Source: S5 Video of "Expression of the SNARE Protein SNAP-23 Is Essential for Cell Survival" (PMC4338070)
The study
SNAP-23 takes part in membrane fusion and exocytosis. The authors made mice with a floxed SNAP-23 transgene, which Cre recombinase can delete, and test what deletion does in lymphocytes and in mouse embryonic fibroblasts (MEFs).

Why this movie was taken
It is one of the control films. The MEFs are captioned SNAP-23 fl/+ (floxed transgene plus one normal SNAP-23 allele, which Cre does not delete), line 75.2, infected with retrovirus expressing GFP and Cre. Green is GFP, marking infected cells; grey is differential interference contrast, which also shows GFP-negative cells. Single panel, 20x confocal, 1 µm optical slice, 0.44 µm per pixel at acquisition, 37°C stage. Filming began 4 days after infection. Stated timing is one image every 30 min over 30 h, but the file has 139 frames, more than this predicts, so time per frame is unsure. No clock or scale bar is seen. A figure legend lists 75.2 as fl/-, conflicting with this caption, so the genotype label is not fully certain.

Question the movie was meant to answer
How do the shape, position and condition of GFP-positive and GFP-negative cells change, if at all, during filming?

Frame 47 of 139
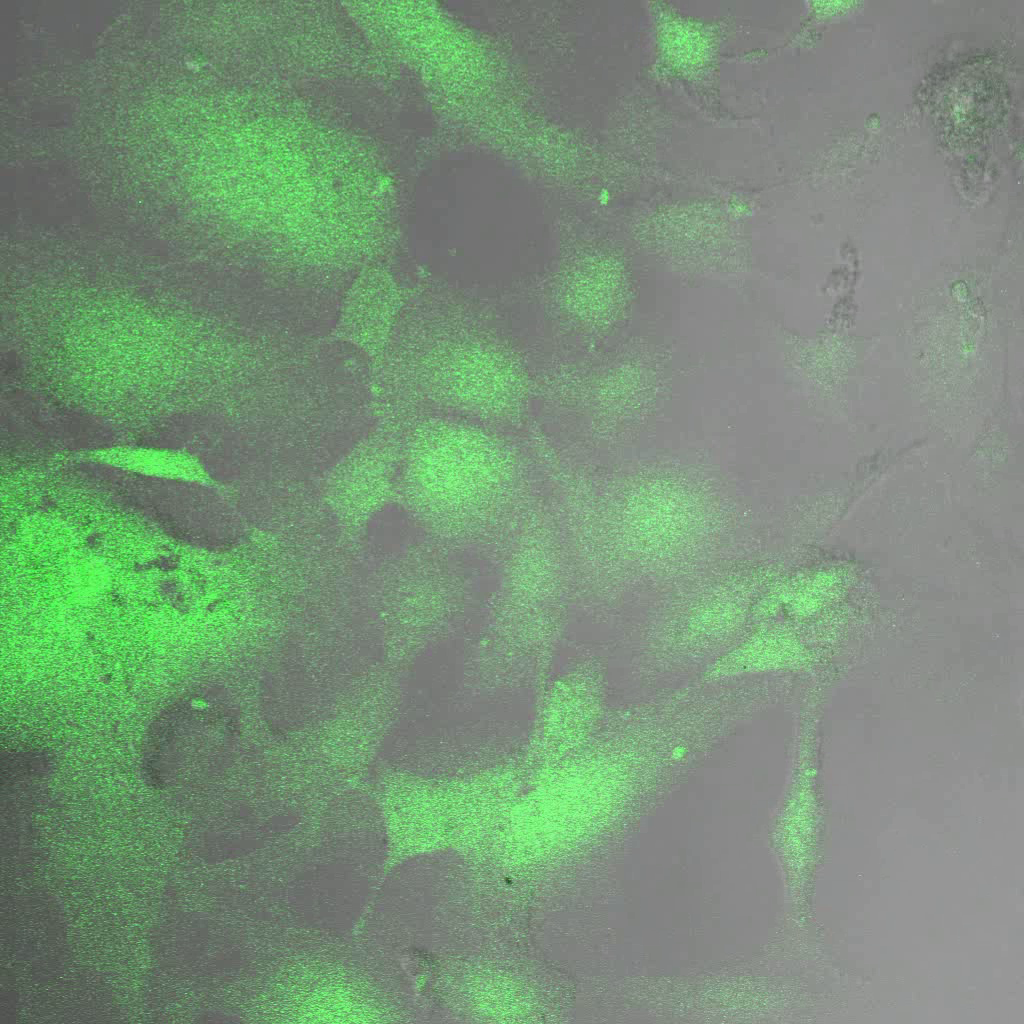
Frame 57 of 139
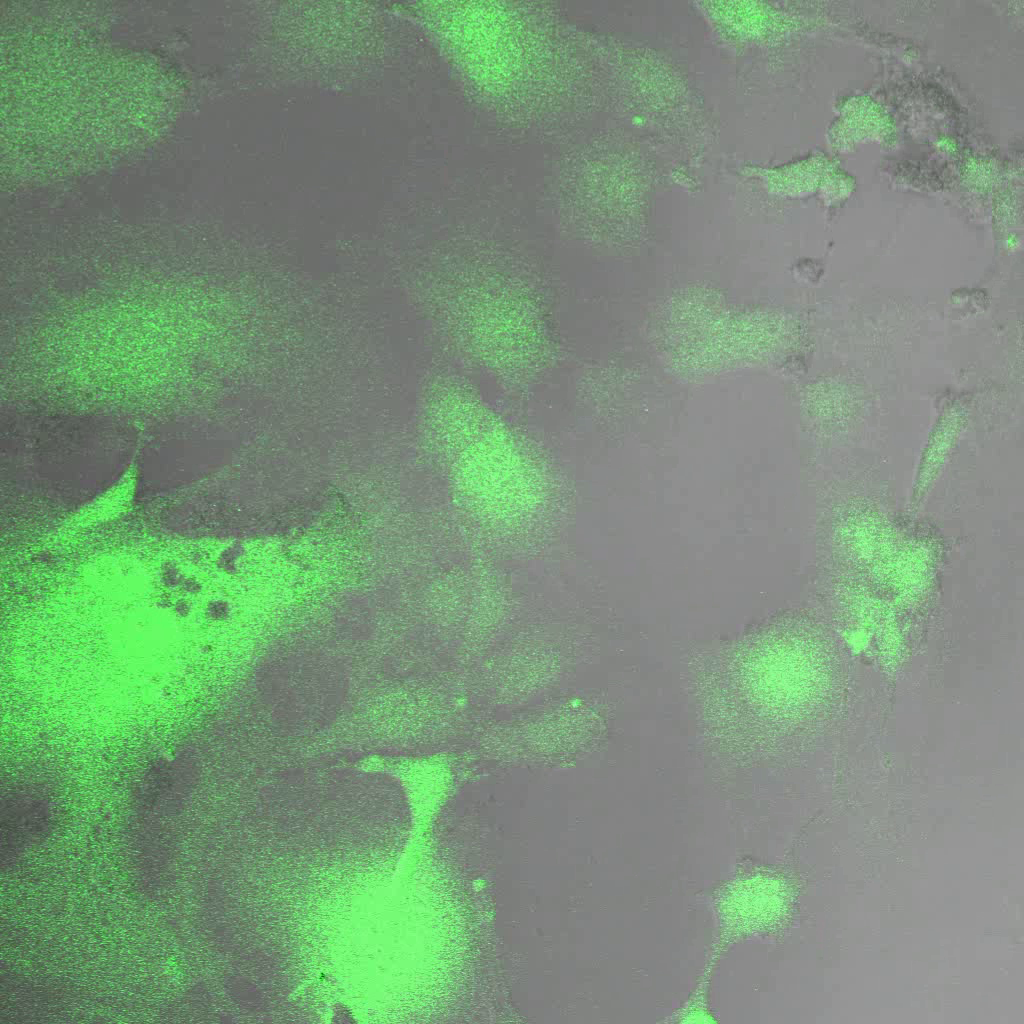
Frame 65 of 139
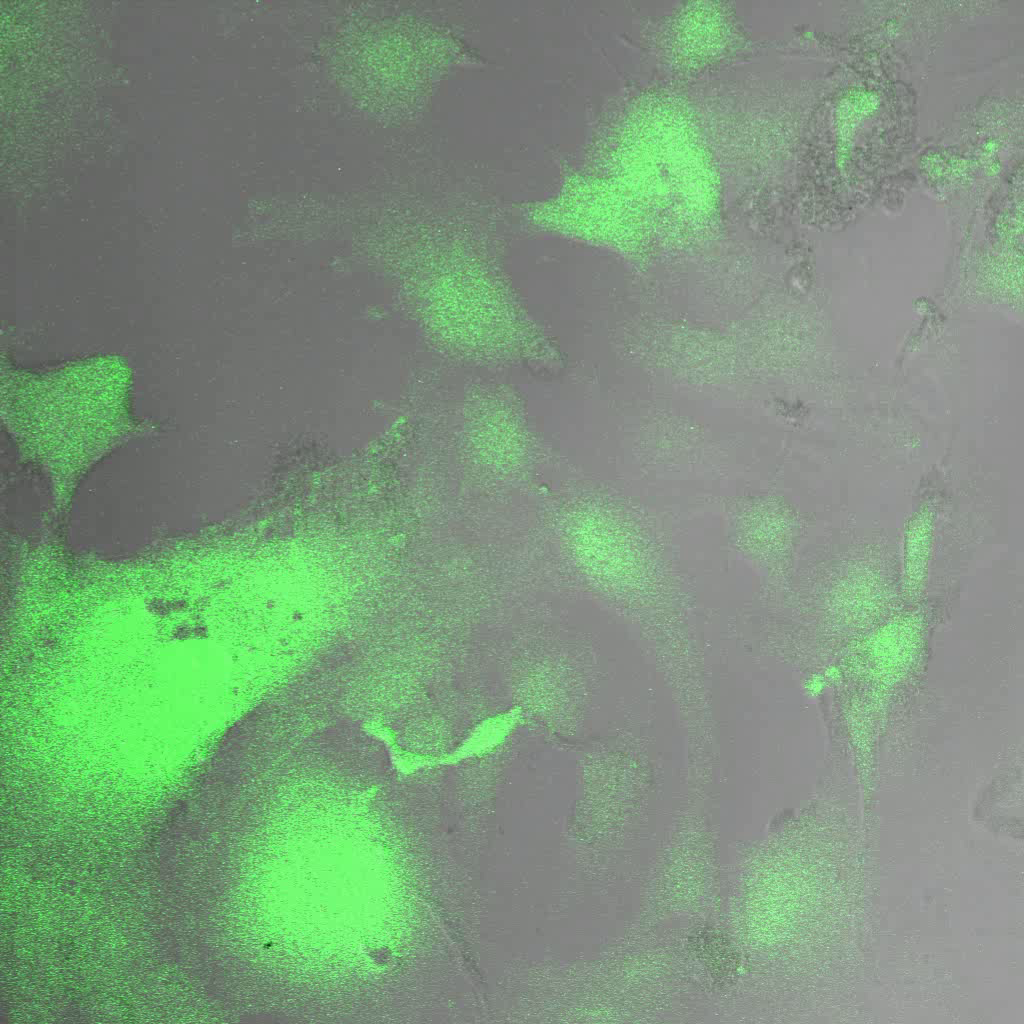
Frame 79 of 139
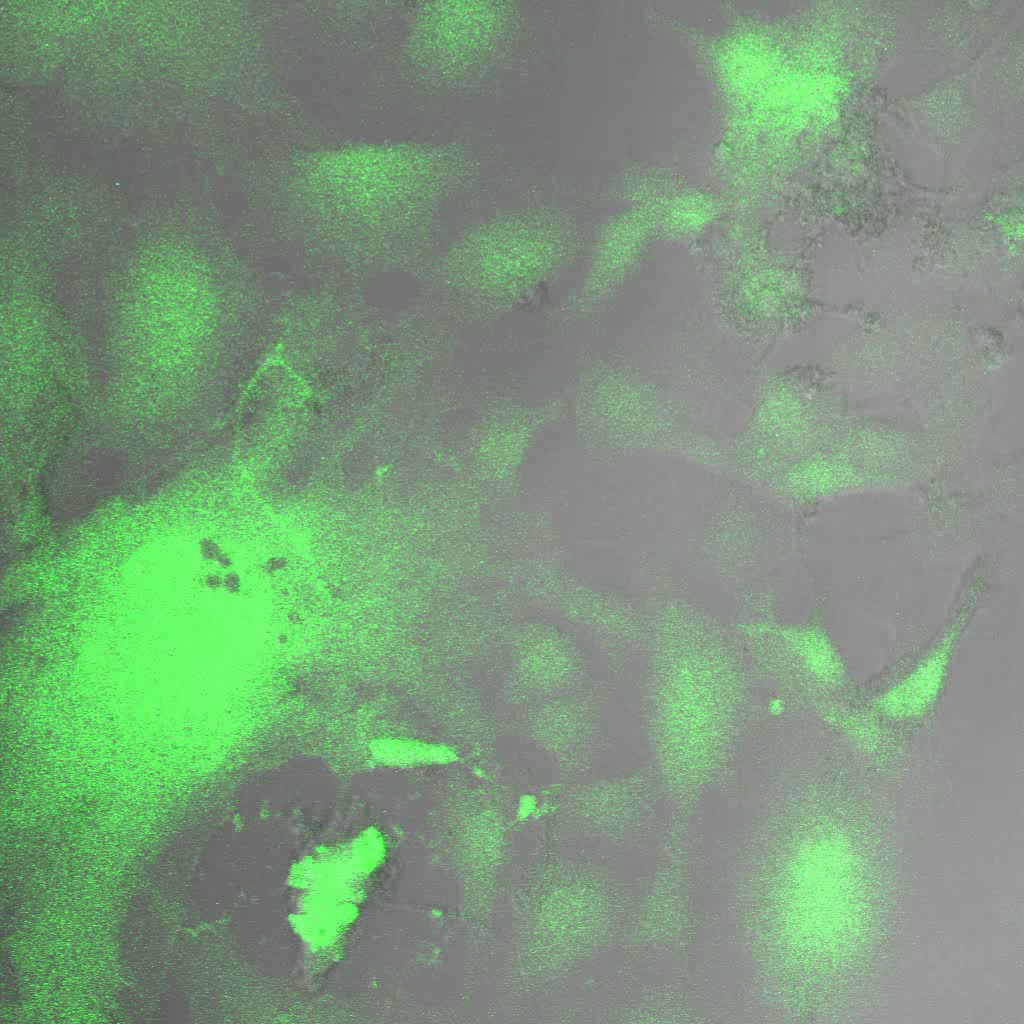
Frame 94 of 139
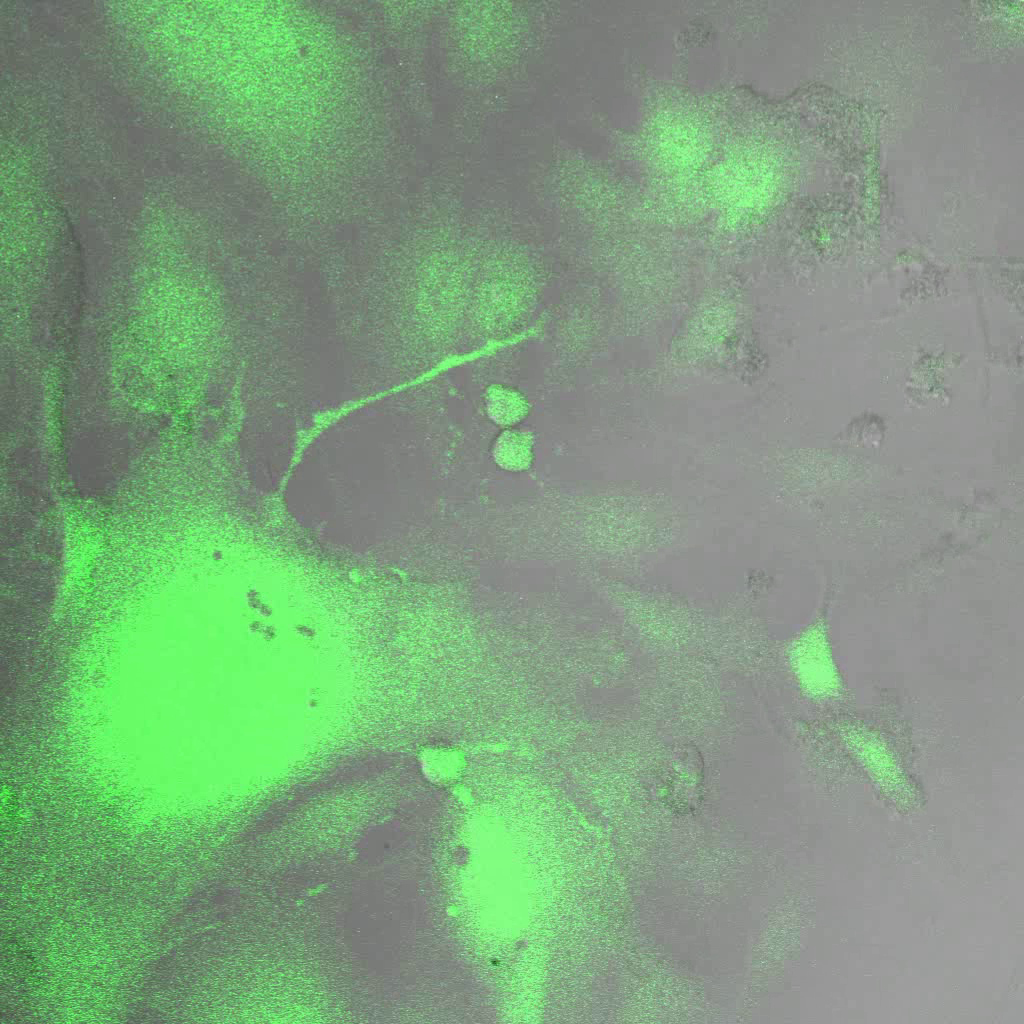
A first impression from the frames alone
One large granular inclusion breaks up quickly, then its pieces hold a fixed constellation and slowly shrink. Seen: one large granular GFP-free zone, ringed by brighter GFP, is intact at frame 36, much smaller at frame 40 and replaced by several small patches by frame 44. From about frame 56 to 83 the patches keep nearly the same relative arrangement (an upper group, a pair below, one to the side) while the cell changes shape. Later they look smaller. Inference: two phases fit rapid break-up of an engulfed corpse or large vacuole into phagolysosome-like pieces, which are then anchored near the nucleus and slowly resolved. The stable pattern fits less well with freely mobile vacuoles, which the notes favoured. Rising GFP saturation could account for part of the apparent shrinkage.

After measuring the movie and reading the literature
Dark mass in giant fibroblast scatters into pieces
In one giant fibroblast, a large grainy GFP-free mass beside the nucleus loses about three quarters of its visible area within two frames and is followed by scattered smaller dark bodies that rearrange; what the mass is was not tested, and its later "shrinking" cannot be told apart from over-exposure.

What cannot be tested here comes first: there is no z-stack, no membrane or lysosome marker, no labelled corpse, and GFP clips. The nature of the mass is therefore open.

The giant fibroblast at lower left of S5 does contain a GFP-free mass. It enters with the cell from the image edge at frames 20-25, so its origin is unseen. It is ragged and textured, next to a brighter nucleus-like lobe, and about 31 µm across at frame 38 at the stated pixel size, larger than one ordinary corpse.

The break-up is real and quicker than first described. Dark area rises from 2685 px (26) to about 4000 (35-38), then is 2762 at 39 and 909 at 40. Sharpness and frame difference do not jump, so a splice or whole-field focus shift is unlikely. Pieces at 40-42 do not account for the loss; more dark bodies are seen over 43-56. I infer spreading in depth and sideways, partly back into the 1-µm slice, rather than digestion.

The constellation is fixed only in part. Patches rearrange at 56-62. From 66 to 96 the upper group and the pair stay 26-33 px apart, but the side patch drifts from 34-39 to 69 px and partly back. Anchoring of the whole set is not supported.

The slow shrinkage is not established. Areas are flat at 66-76 and fall as clipping rises; gain of 1.5-2 with clipping gives falls of the same size. Interior brightening is matched when frame 76 is used and not when 66 or 70 are, and the true GFP rise is unmeasured, so some real loss remains possible.

Across movies, 2 of 3 large dark bodies followed became pieces. The S6 cell splits more slowly, its pieces are mobile, may rejoin at 102-105, and are nearly gone by 112. The third, in S5, vanishes whole, with a DIC body at the cell margin before and after: outside debris can imitate an inclusion.

Best explanation: intracellular GFP-excluding compartments dispersing (0.75), split between engulfed debris (0.4) and a corpse-free cluster (0.35); outside debris 0.2. The source paper calls these cells healthy and mentions no inclusions (Fig 6; S1 Fig). The nearest paper opened shows break-up of a large phagosome before slow degradation in worm skin. What is left as new is one unlabelled example in a cultured fibroblast.

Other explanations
1. Extracellular debris indenting or lying over/under the cell, with plane changes (0.2). For: in the third cell (S5) a DIC body is at the margin at 82-84, a GFP hole is present at 86-92, and a DIC body is at the margin again at 96-97 (same object inferred); the giant cell's lost area seems to return; some patches touch its margin. Against: most pieces stay inside its GFP for tens of frames.
2. Condensed chromosomes of a polyploid cell in mitosis (0.05). For: two bright lobes, possibly nuclei, are clear only at about 44-55. Against: a nucleus-like lobe is already beside the mass at 28-38, the cell does not round, pieces persist.
3. For the slow shrinkage alone: clipping and out-of-focus GFP (0.7). For: areas flat until clipping rises, simulation gives falls of the same size, partial recovery at 92-94, and gain x2 on frame 76 gives an interior ratio of 0.50, as observed at 88-90. Against: gain x2 on frames 66 and 70 gives only 0.23-0.25, and a real 1.5-2-fold GFP rise was not measured, since the signal is clipped.

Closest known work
Nearest opened: PMC10023159 (passages). In C. elegans hypodermis engulfs neuronal exophers; the large phagosome breaks into small vesicles in about 2 h and contents are lost over 3-4 days. Same: one large body, then several, then slow loss. Differs: worm, labelled cargo, identified phagosome. Left as new: only an unlabelled example in one cultured giant MEF.
PMC7822940 (opened passages): cell-in-cell death in MCF10A; cites earlier work on entotic vacuole fission and PIKfyve-dependent shrinkage. Differs: epithelial cells, pH reporter, inner cell followed.
PMC7946854 (opened passages): review; phagosomes move to the perinuclear region; Snap23 proposed in phagosome-lysosome fusion. Location only, as this line keeps a normal allele.
PMC5712531 (opened at abstract): fibroblasts are known non-professional phagocytes.
PMC11581207 (not opened, listing): polar-body corpse breakdown in worms.

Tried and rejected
Whole-cell dark-area segmentation missed the mass at 33-35, where it is plainly visible, and was replaced by hand-centred windows. Whole-frame registration gives no reliable stage drift; only sharpness and difference are used, and they do not exclude a small local change of plane. DIC isolation is poor. Triple tracking rejected after 97. "Fixed" for the whole set rejected on the side patch and on frames 56-62. Slow shrinkage rejected as a finding. Splice at 38-40 judged unlikely. No absolute times, as the frame interval is uncertain.

